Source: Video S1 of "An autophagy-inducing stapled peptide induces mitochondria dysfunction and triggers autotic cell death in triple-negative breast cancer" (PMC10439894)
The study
The authors treat cultured human triple-negative breast cancer cell lines with Tat-SP4, a stapled peptide with a cell-penetrating Tat sequence, designed to bind the autophagy protein Beclin 1, and test how it affects the cells.

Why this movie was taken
To follow living MDA-MB-231 cells after the peptide is added. Cells were stained for 30 min with TMRM (red), a dye whose mitochondrial signal depends on mitochondrial membrane potential; imaging started immediately after adding Tat-SP4 (30 µM in the figure legend and results, 20 µM in the methods). Single panel: red TMRM over a grey transmitted-light image. Leica confocal, 63x oil objective, cells kept at 37 °C and 5% CO2. The printed clock runs from 0 to about 3 h 15 min. Scale bar 25 µm. No untreated control is shown in this movie.

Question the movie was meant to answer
What happens, if anything, to the TMRM signal and to the shape, movement and appearance of the cells over time after the peptide is added?

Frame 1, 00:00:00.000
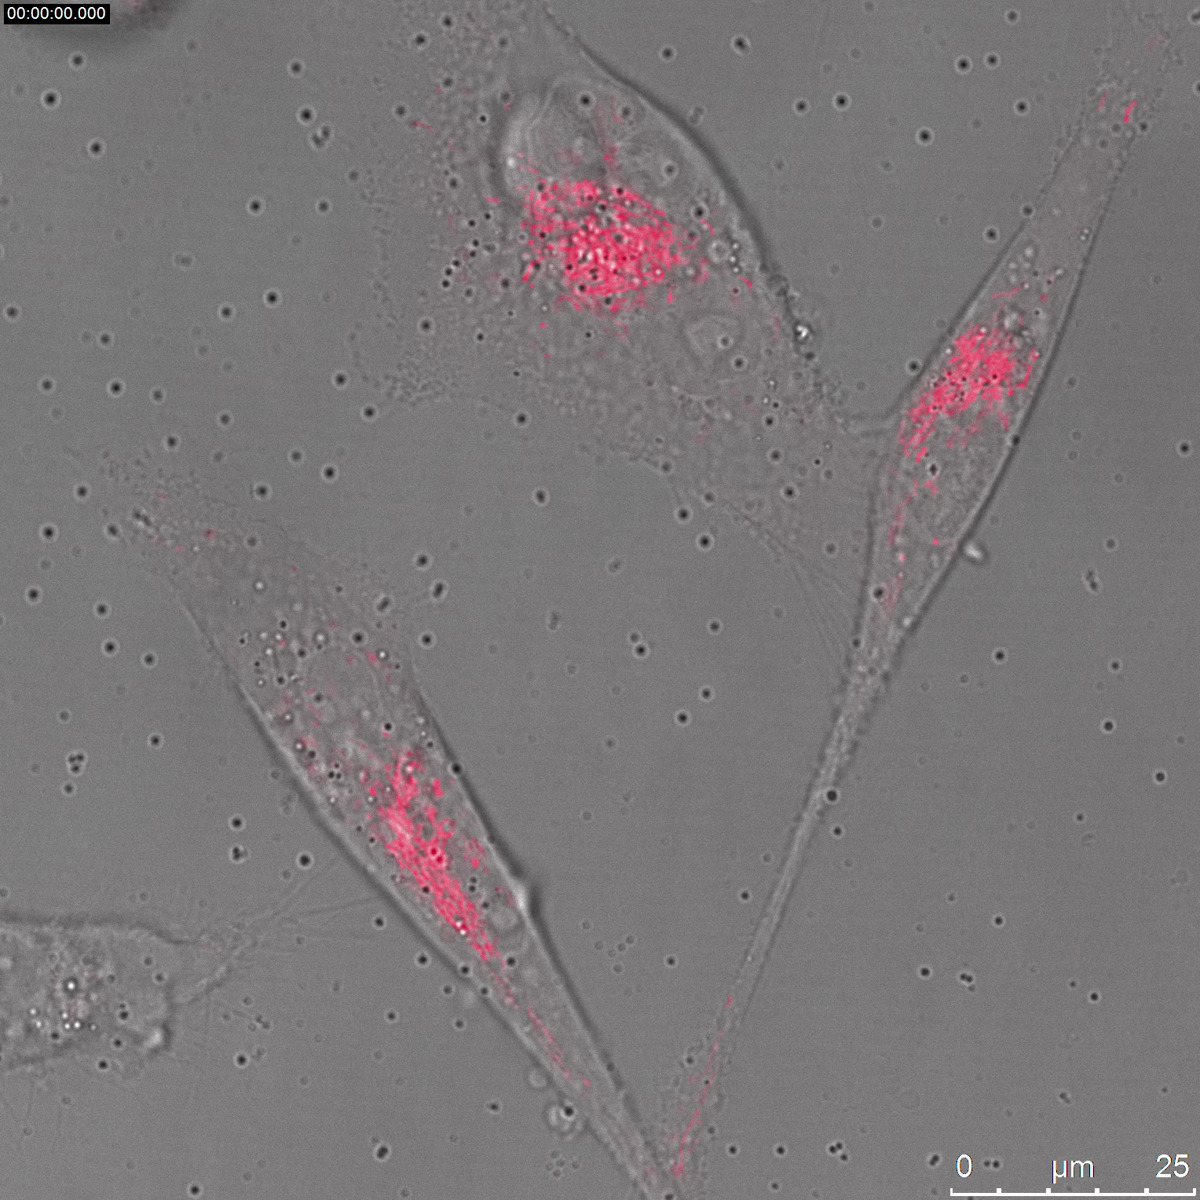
These MDA-MB-231 cells are migratory, mesenchymal-type cancer cells that keep their shape by anchoring actin-rich edges to the glass, and here they are well spread: two are spindles drawn out into long tails, and one has a broad, thin lamella whose edge and fine strands already touch the neighbouring spindle. Respiration pumps protons out of the mitochondrial matrix, and the resulting negative potential draws in TMRM, a cation. Three cells retain the dye in fine threads and short rods packed beside the nucleus, with a few mitochondria far out in the tails, so their mitochondria are polarised and the network is at least partly filamentous. One partial cell at the edge shows no clear TMRM, perhaps because its mitochondria lie outside the field or focal plane, or because it is already depolarised. Part of a fifth, thick and rounded cell with some TMRM lies in the far corner.

Beclin 1 normally works with the lipid kinase VPS34 to drive autophagy and endosomal trafficking. The Tat sequence should carry the peptide inside to engage it, although a cationic peptide could also act on membranes directly. The experiment asks whether the cells can then maintain mitochondrial potential, adhesion and membrane integrity. Imaging began just after addition, so this is close to a baseline: the margins of the spread cells are smooth, with no widespread blebbing or swelling, and only a few small vesicles and vacuoles are present.

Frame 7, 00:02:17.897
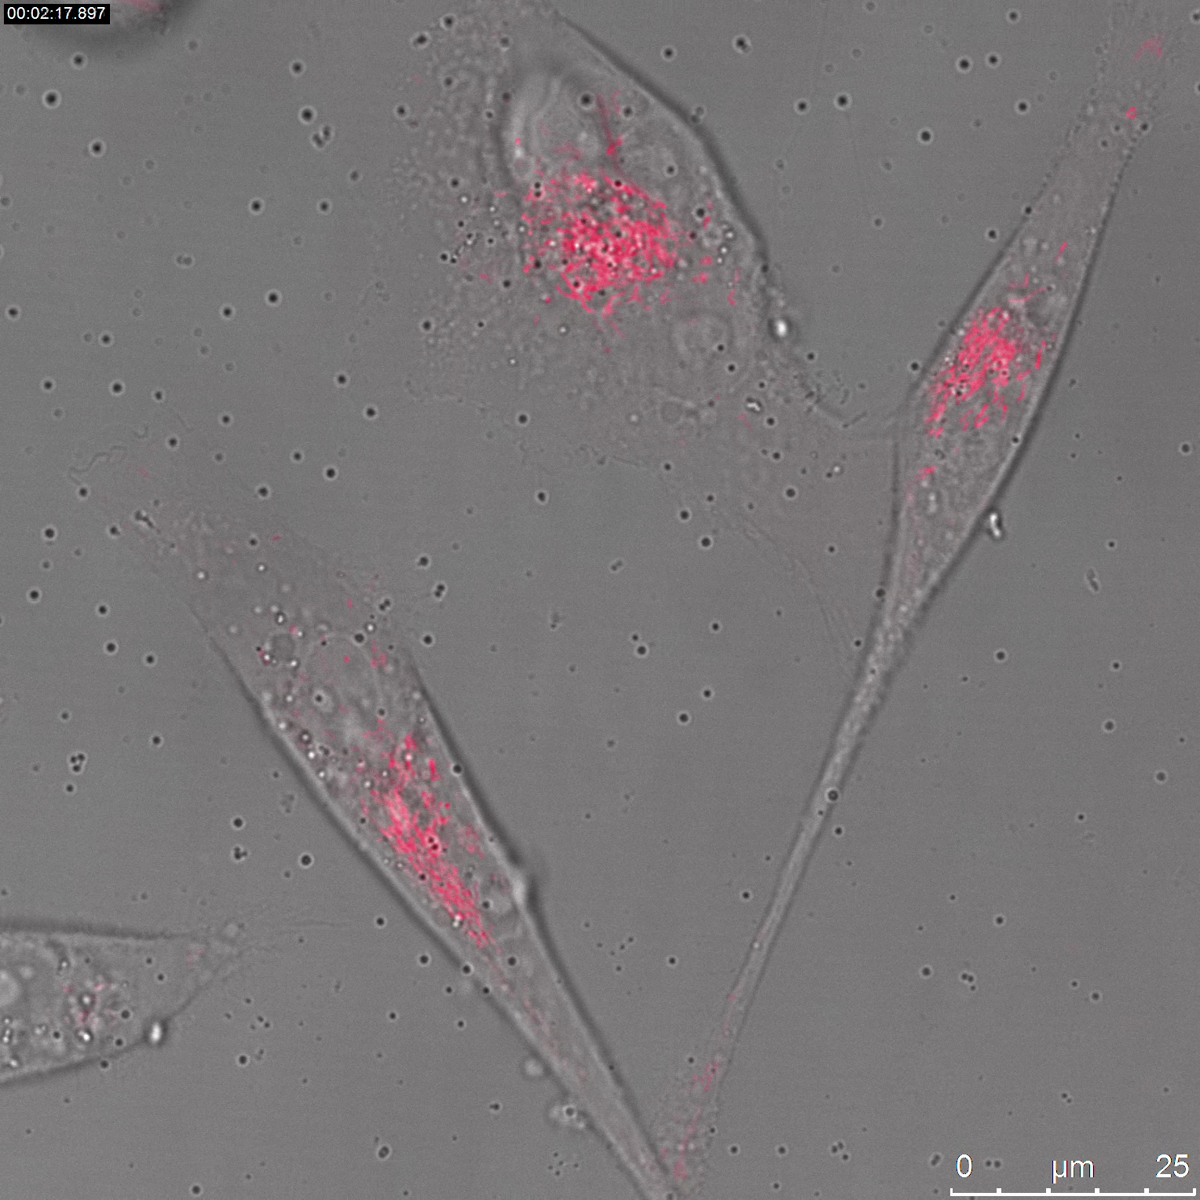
The three well-stained cells still hold mitochondrial potential more than two minutes after peptide addition: TMRM remains concentrated in threads and rods beside their nuclei. It has thinned modestly, most clearly in the spindle cell beside the broad cell, where the strand running past the nucleus toward the tail has nearly gone, and in the tail mitochondria of both spindles. Slight depolarisation would do this, but so would photobleaching, mitochondria moving out of the thin optical section, or a small focus change, and there is no control to separate them.

The cell edges are being remodelled. The broad cell's thin lamella has drawn in along part of its outer margin, and one side of the neighbouring spindle has straightened, probably through actomyosin tension and adhesion turnover, which is normal for these motile cells. No cell swells or blebs extensively.

One correction: the partial edge cell now shows faint TMRM spots, so it is not fully depolarised.

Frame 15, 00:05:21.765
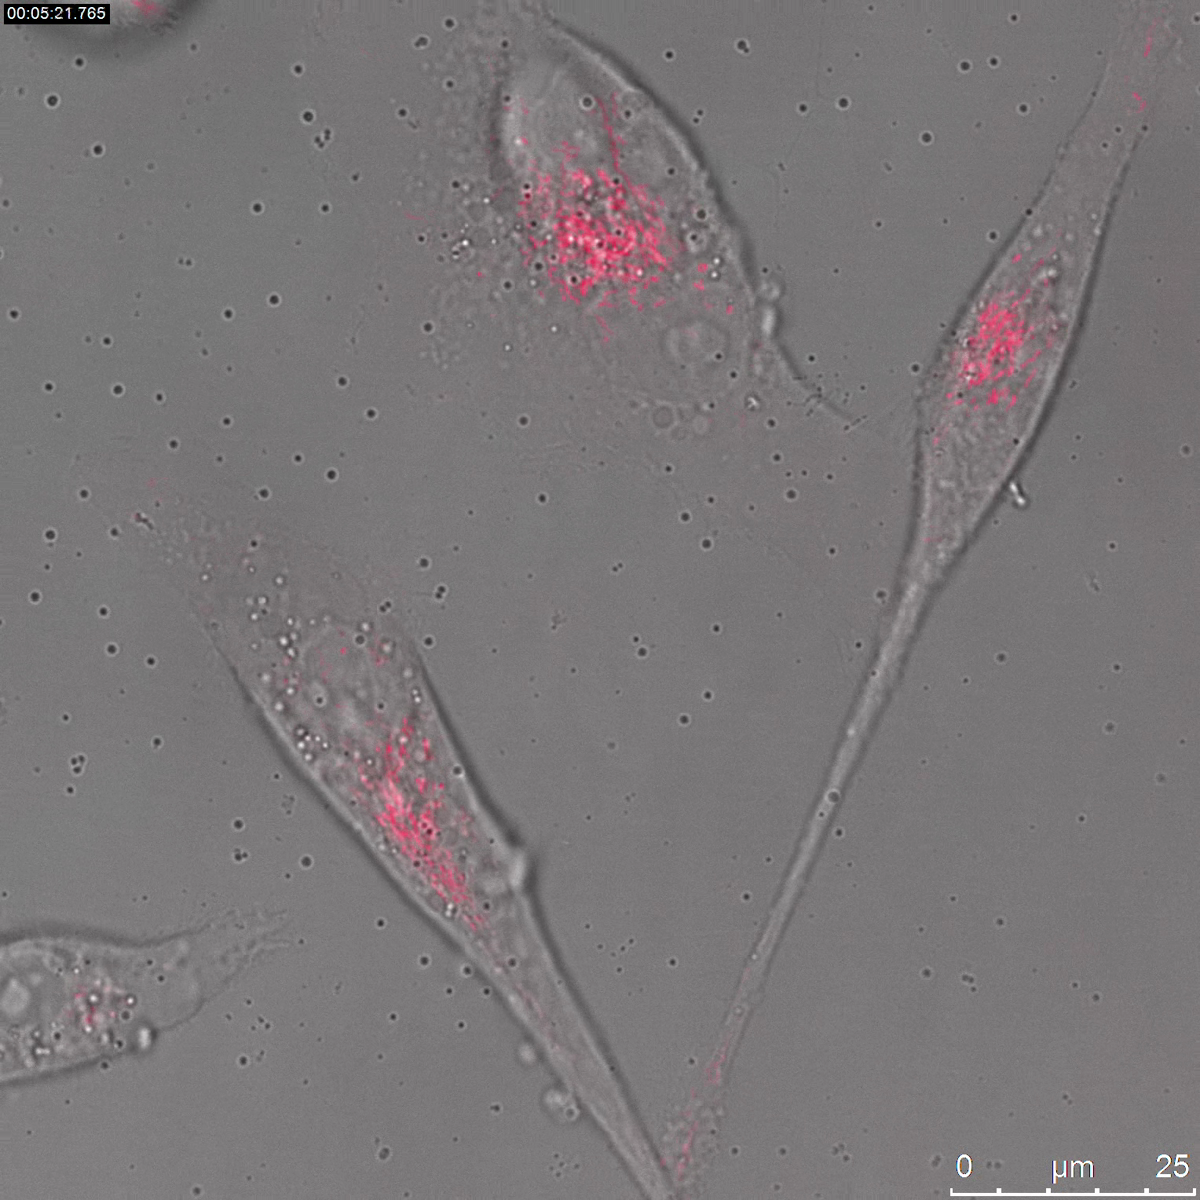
The cells' mitochondrial signal drops unevenly while their edges pull in. TMRM remains in perinuclear threads and rods in all three well-stained cells, but compared with the start it is about a quarter weaker in the broad cell, a third weaker in the adjacent spindle and almost 40% weaker in the far spindle. Much of the fall comes in one step at about 4.6 minutes, when vesicles and particles near the glass also sharpen, so a focus shift explains at least part of it and true depolarisation is not yet shown.

The spindle beside the broad cell has drawn in its facing side by about 2 µm, narrowing its body and shifting the start of its tail, while its mitochondria have packed more tightly near the nucleus. The partial edge cell has shortened the fibres at its tip. Actomyosin tension on weakening adhesions probably explains both, and ordinary migration could produce them as well as the peptide.

On the broad cell's margin, a small protrusion has enlarged into a bleb-like bulge, suggesting local membrane detachment from the cortex. Its lamella also shows one or two faint, clear vacuoles. None of the spread cells has swollen or rounded up.

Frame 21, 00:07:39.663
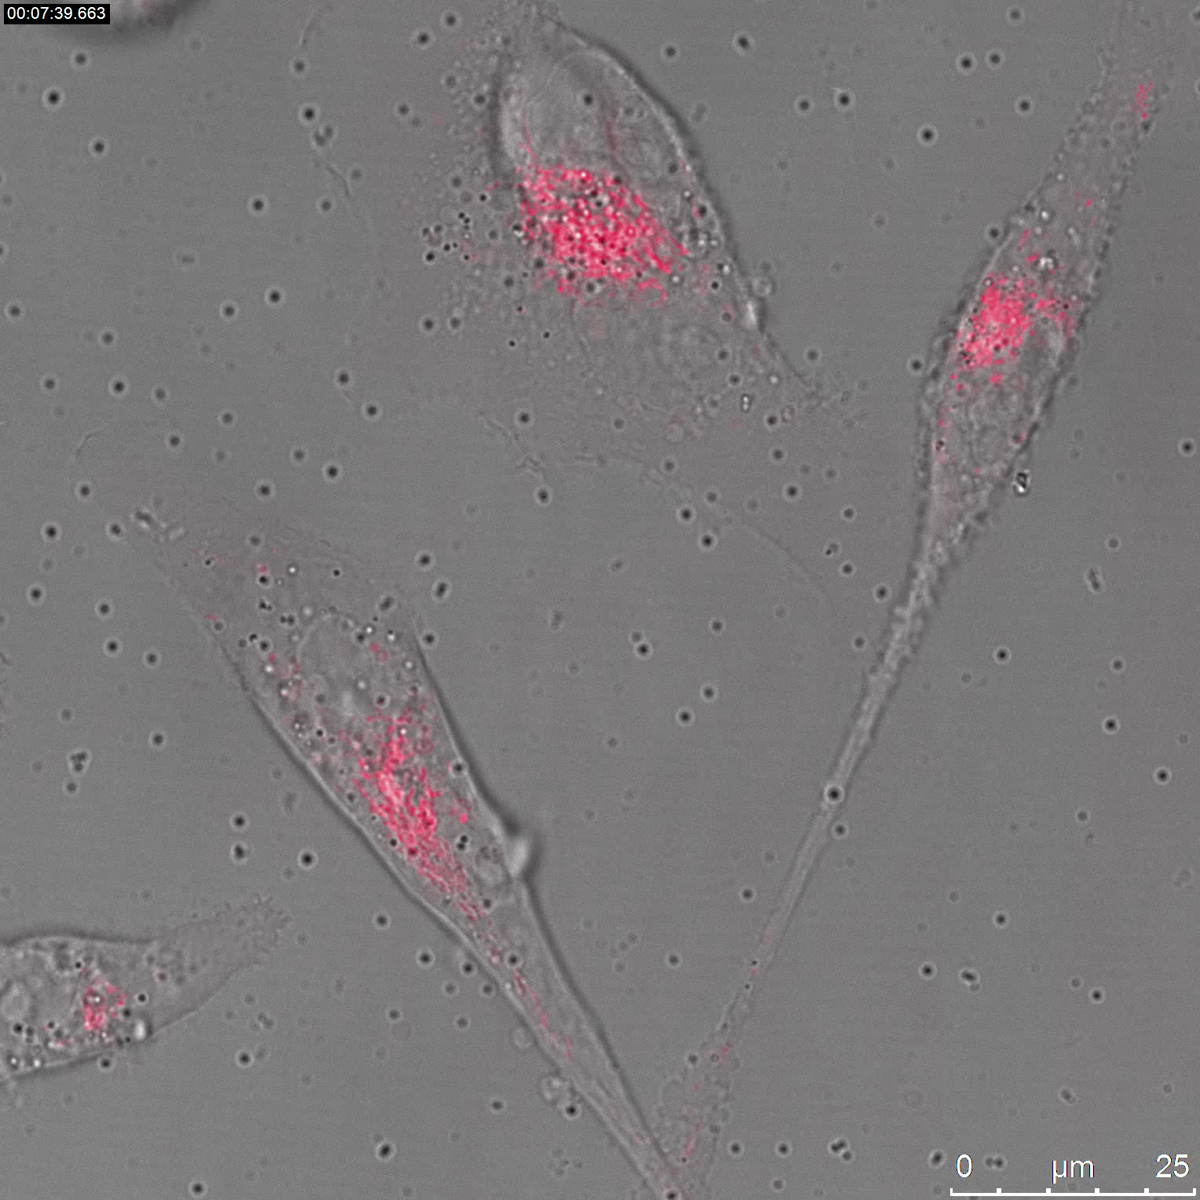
The cells keep their mitochondria polarised: TMRM is as strong as before or stronger in all three well-stained cells and in the partial edge cell, whose spots are now clearer. The broad cell's and adjacent spindle's mitochondria form denser perinuclear clusters. The focus has moved, probably toward the glass, since many vesicles have turned from bright to dark and the broad cell's thin lamellar edge has become visible. The gain is therefore not evidence of hyperpolarisation, and the thinning noted earlier was probably at least partly a focus effect.

The spindle beside the broad cell changes most. Its smooth margin becomes finely crinkled along the body and upper tail, progressively over the last minute or so. Small cortical protrusions or folding of slack membrane as the edge retracts could produce this. Focus contributes, but the other spindle stays smoother, so the response is probably partly cell-specific. Peptide action on the membrane or cortex is possible but unproven. No cell rounds up, and the broad cell's bulge has not grown.

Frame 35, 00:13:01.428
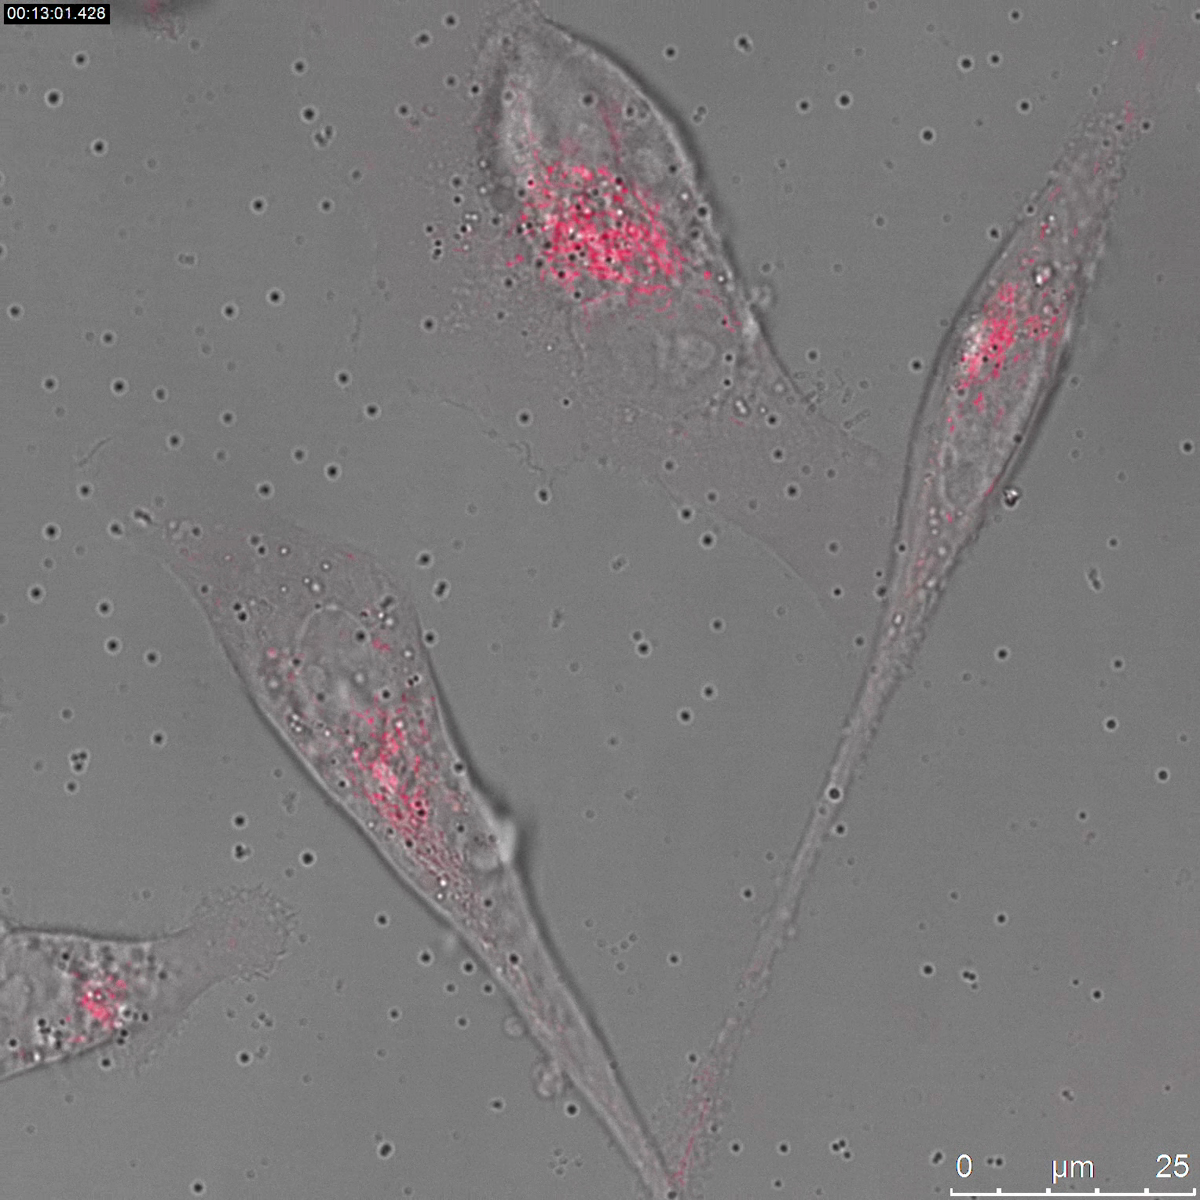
The cells are still actively protruding, but the far spindle is losing TMRM faster than the others. Its perinuclear signal falls from roughly four-fifths of its starting strength to about half between 8 and 13 minutes and becomes more dotted. The adjacent spindle dims more erratically, the broad cell keeps about four-fifths although its threads look more broken, and the edge cell brightens. Early depolarisation or mitochondrial fission in the far spindle could do this; focus shifts account for some of it, though not readily for opposite trends in neighbouring cells.

The partial edge cell's tip has opened into a finely toothed fan, probably through branched-actin assembly, so its cortex and adhesions are still working. The broad cell's thin lamella, in contact with the neighbouring spindle from the start, now shows as a continuous sheet reaching it; refocusing makes this clearer, so new advance is uncertain.

The adjacent spindle has lost its crinkled margin, smoothing over about two to three minutes into a taut outline around a clear, elongated nucleus. This reversal makes lasting membrane damage an unlikely explanation for the crinkling; retensioning of slack membrane, helped by refocusing, fits better. A rounded outline in the broad cell's lamella may be a second nucleus, its own or an underlying cell's.

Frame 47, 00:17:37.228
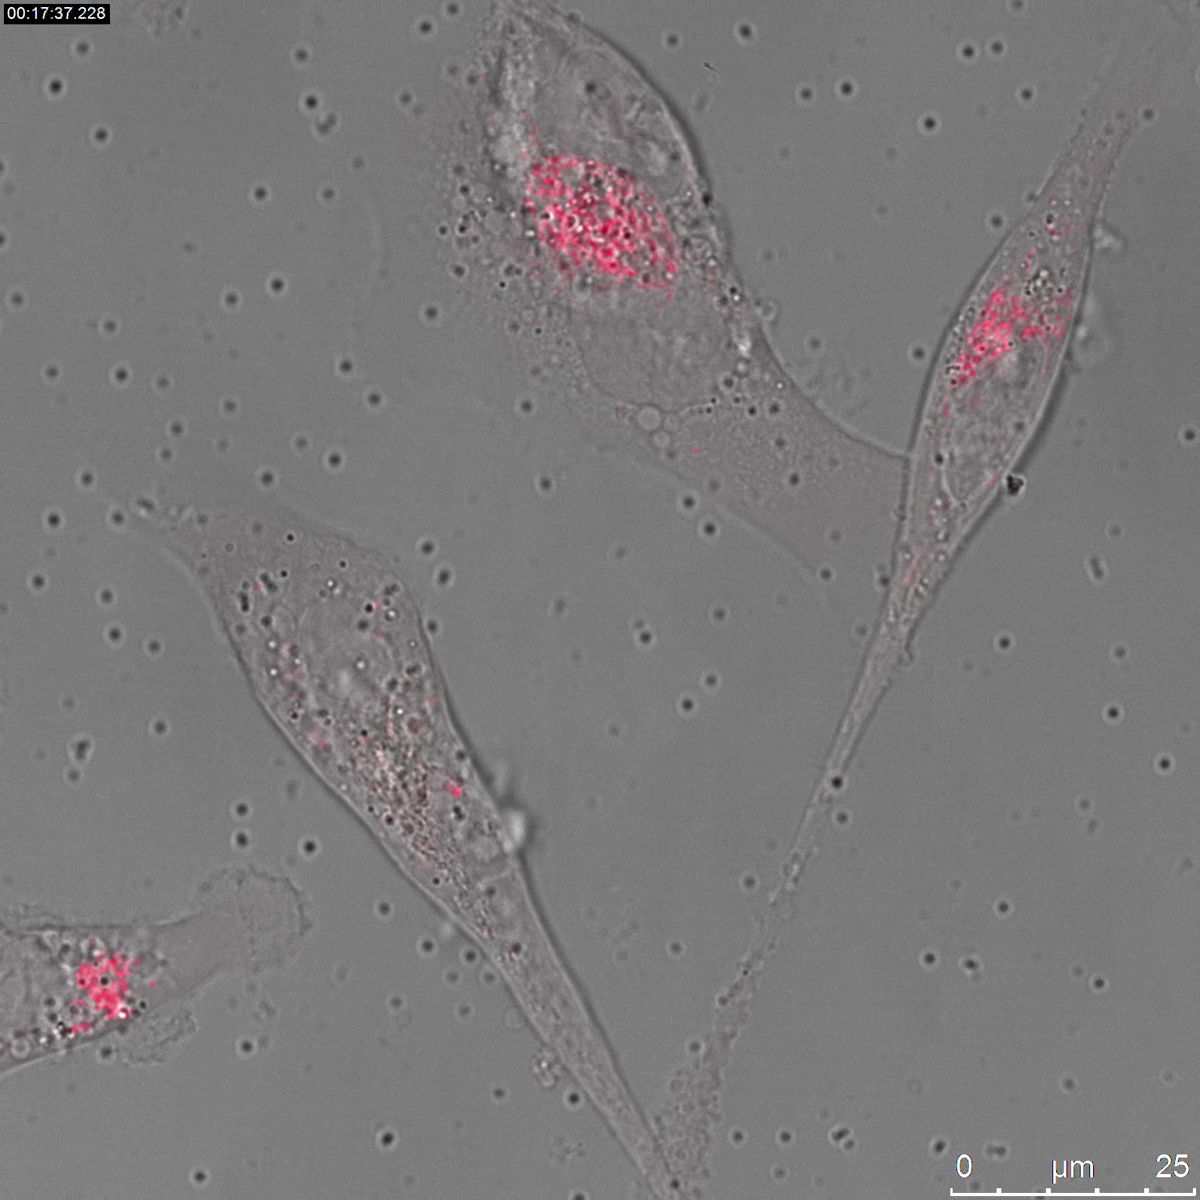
The far spindle, the one away from the broad cell, loses most of its mitochondrial potential signal while its neighbours do not. Its perinuclear TMRM, already down to about 45% of its starting strength near 14.5 minutes, falls to some 16% by 17.6, leaving a few spots, the brightest near the start of the tail. The granules in that region remain visible in transmitted light. Over the same minutes the broad cell loses only about a tenth of its signal and the edge cell gains, so neither uniform bleaching nor focus readily explains it. Proton leak, permeability transition or failing respiration could, as could plasma-membrane depolarisation, which also lowers TMRM uptake. Peptide and light stress remain unseparated; in other cancer cells, Tat-SP4 lowers mitochondrial potential within 30–60 minutes (PMC12736451, PMC9913477).

This cell stays spread with an intact outline, so loss of TMRM precedes any visible collapse. The adjacent spindle keeps more than half of its perinuclear signal, although its distal tail has lost signal.

The broad cell's lamella meets that spindle along a taut, concave edge, and its roughly 3 µm vacuole, visible since about 11 minutes or before, is sharp again. The edge cell's fan has broadened, so its actin machinery is still working, while the thick corner cell has withdrawn from view.

